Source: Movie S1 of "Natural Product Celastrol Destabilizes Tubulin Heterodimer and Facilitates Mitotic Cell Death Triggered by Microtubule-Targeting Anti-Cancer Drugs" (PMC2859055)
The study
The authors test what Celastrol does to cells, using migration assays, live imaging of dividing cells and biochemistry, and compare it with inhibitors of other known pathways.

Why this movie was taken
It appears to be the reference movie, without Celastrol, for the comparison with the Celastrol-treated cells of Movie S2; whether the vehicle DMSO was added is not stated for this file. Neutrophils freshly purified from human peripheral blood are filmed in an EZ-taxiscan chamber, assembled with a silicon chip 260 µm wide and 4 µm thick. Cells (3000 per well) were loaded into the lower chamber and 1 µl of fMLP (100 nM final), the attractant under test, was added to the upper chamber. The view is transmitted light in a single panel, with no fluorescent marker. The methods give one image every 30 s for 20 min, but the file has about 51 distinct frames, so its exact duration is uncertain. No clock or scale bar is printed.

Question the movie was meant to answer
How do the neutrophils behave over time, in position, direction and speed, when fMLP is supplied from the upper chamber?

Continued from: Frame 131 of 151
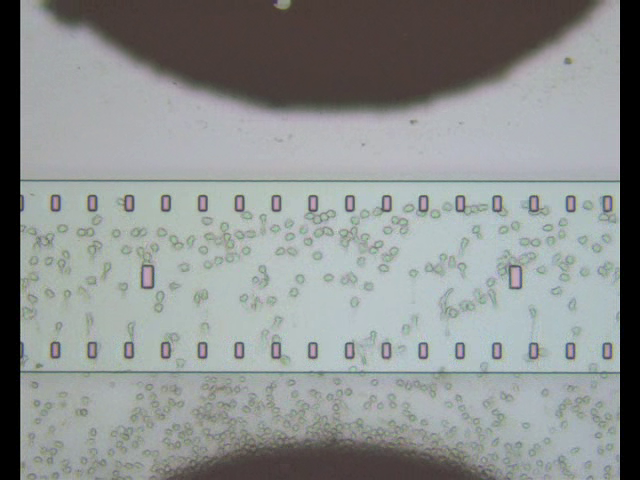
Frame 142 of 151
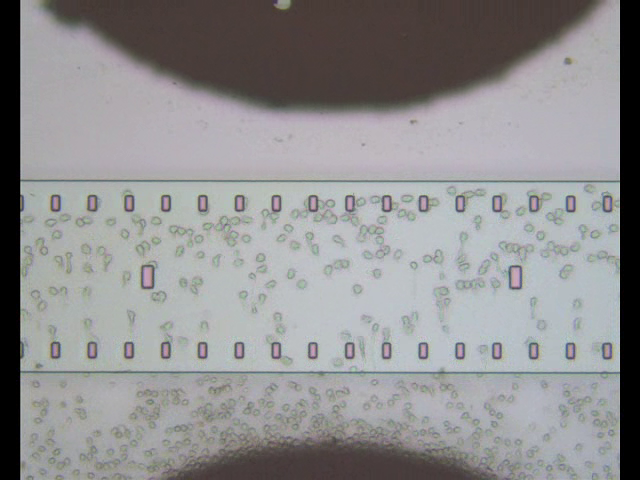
The foremost neutrophils have now cleared the last posts and are about 95% of the way to the fMLP source. Over three new images, front cells gain about 7–14 µm/min on the earlier assumptions. The most advanced still move briskly, so sensing has not visibly failed near the source, where receptor occupancy should be highest. None has clearly crossed the far edge.

The long-tailed follower near a first-row post keeps climbing and loses most of its tail within the interval, so its uropod adhesions have probably given way. It then barely moves in the last step. Higher up, another follower draws out along the gradient instead, its front probably outrunning its rear.

The oblique chain first bunches as its strongly stretched member compacts, then splits into a sideways row beside the large post and a short upright file. Such rapid rearrangement favours passing contacts between independent crawlers, although local LTB4 remains possible. One pale entrant climbs from the terrace edge to the first posts, so sparse recruitment continues from a still-full reservoir.

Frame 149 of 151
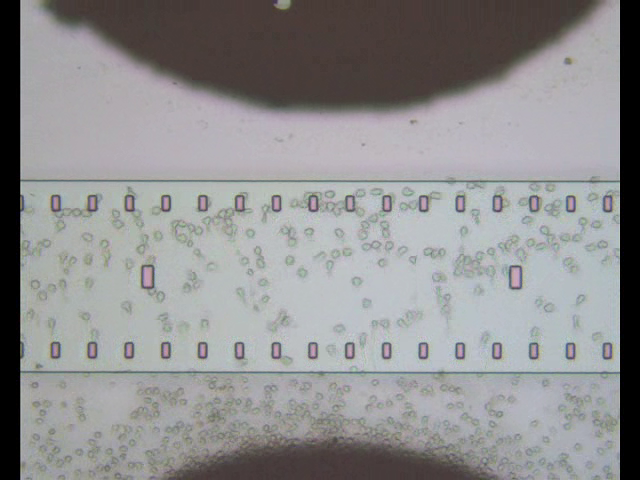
The foremost neutrophils have now reached the far edge of the terrace, completing the climb toward the fMLP source. Over about two new images, a few front cells gain roughly 9–13 µm/min on the earlier assumptions and touch or straddle that edge, though none is clearly free in the upper chamber. Most other trackable cells gain about 4–13 µm/min, so receptor sensing and the motor response still work along most of the route.

Beside the large post, the sideways row climbs into slower cells ahead and forms a clump, showing again how unequal speeds make clusters. One follower above the first posts covers about 20 µm, while neighbours trail faint strands, probably retraction fibres. Two pale entrants also advance, but most of the reservoir stays behind.

Across the movie, the neutrophils that entered held direction much better than speed, with only local reversals. This supports fMLP chemotaxis, although a no-gradient control would be needed to prove it.

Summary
Human neutrophils crawl up the expected fMLP gradient across a shallow terrace. From other work, FPR1 and Gi signal to the front; Rac1 builds actin there, while RhoA and myosin II contract and release the rear (PMC9630475). The file holds 41 distinct images, each shown several times; at one per 30 s they span exactly the 20 min stated in the methods. Distances assume that the terrace spans 260 µm.

At the start, several dozen cells have entered, with leaders a third of the way across. Within about 1–1.5 min a crowded wave follows. By about 4.5 min (frame 34) it has cleared much of the first row of posts, while most leaders make only 4–6 µm/min. The leaders reach the midpoint near 7 min (frame 53). The wave, advancing steadily at about 11 µm/min, reaches it near 10 min (frame 76) and later merges with them at similar speeds, mostly 8–14 µm/min. The first cells touch the far edge near 20 min (frame 149). Individual cells stretch, release their rears or briefly retreat, but the population keeps advancing. Most of the reservoir stays behind.

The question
The movie answers this partly. Position is clear: the foremost cells lie about 36, 46, 57, 72 and 100% of the way across in frames 1, 34, 68, 106 and 149. Direction is consistent: most trackable cells move toward the source with little sideways drift, and reversals are rare and local (frames 53, 68, 83, 98); the leader that slips back by frame 53 has recovered by frame 61. Speed varies, typically 4–15 µm/min. The front of the wave holds its pace throughout, whereas the early leaders are slow and then faster. These values depend on the scale and on the 30 s interval, which the image count supports.

Neighbours moving unequally argue against uniform flow. However, this movie has no uniform-fMLP or no-fMLP control and no view of the gradient, so it supports chemotaxis without proving it. It also cannot show what Celastrol does.

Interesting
1. Early leaders slow after the first step, then speed up from about 7 min. Followers lower down moved at full speed meanwhile, so a late gradient alone fits poorly; recovery from partial desensitisation, weak early polarity or local gradient shape remain possible. I am fairly confident of the pattern, but not of the cause. Test: image a fluorescent tracer of similar size to fMLP alongside tracked cells, and vary the delay before adding fMLP.

2. Recruitment comes as one large wave, then a trickle, although many cells remain in the reservoir. The crowd lying along its edge thins to about half by 3 min, so the wave probably drew on cells already waiting there. Responsive cells may also have gone first, the chamber gradient may flatten, or the narrow gap may exclude stiffer cells. The pattern is clear; the cause is uncertain. Test: recover the cells left behind, compare their FPR1 and stiffness, and give them a fresh gradient. Vary the gap height.

3. Followers often draw out long tails while front cells stay compact. Stretched cells either release the rear or lose the front, and one cell does both: held between two posts for about 5 min, its front collapses and re-extends before it climbs free by frame 98. This may reflect differences in adhesion or RhoA–myosin II activity; in other work, human neutrophils with a rear-retraction defect also elongate and slow in this kind of chamber (PMC9630475). I am moderately confident, since crowding hides some outlines. Test: image myosin II-inhibited, ROCK-inhibited and integrin-blocked cells at higher magnification, scoring tail length and rear release.

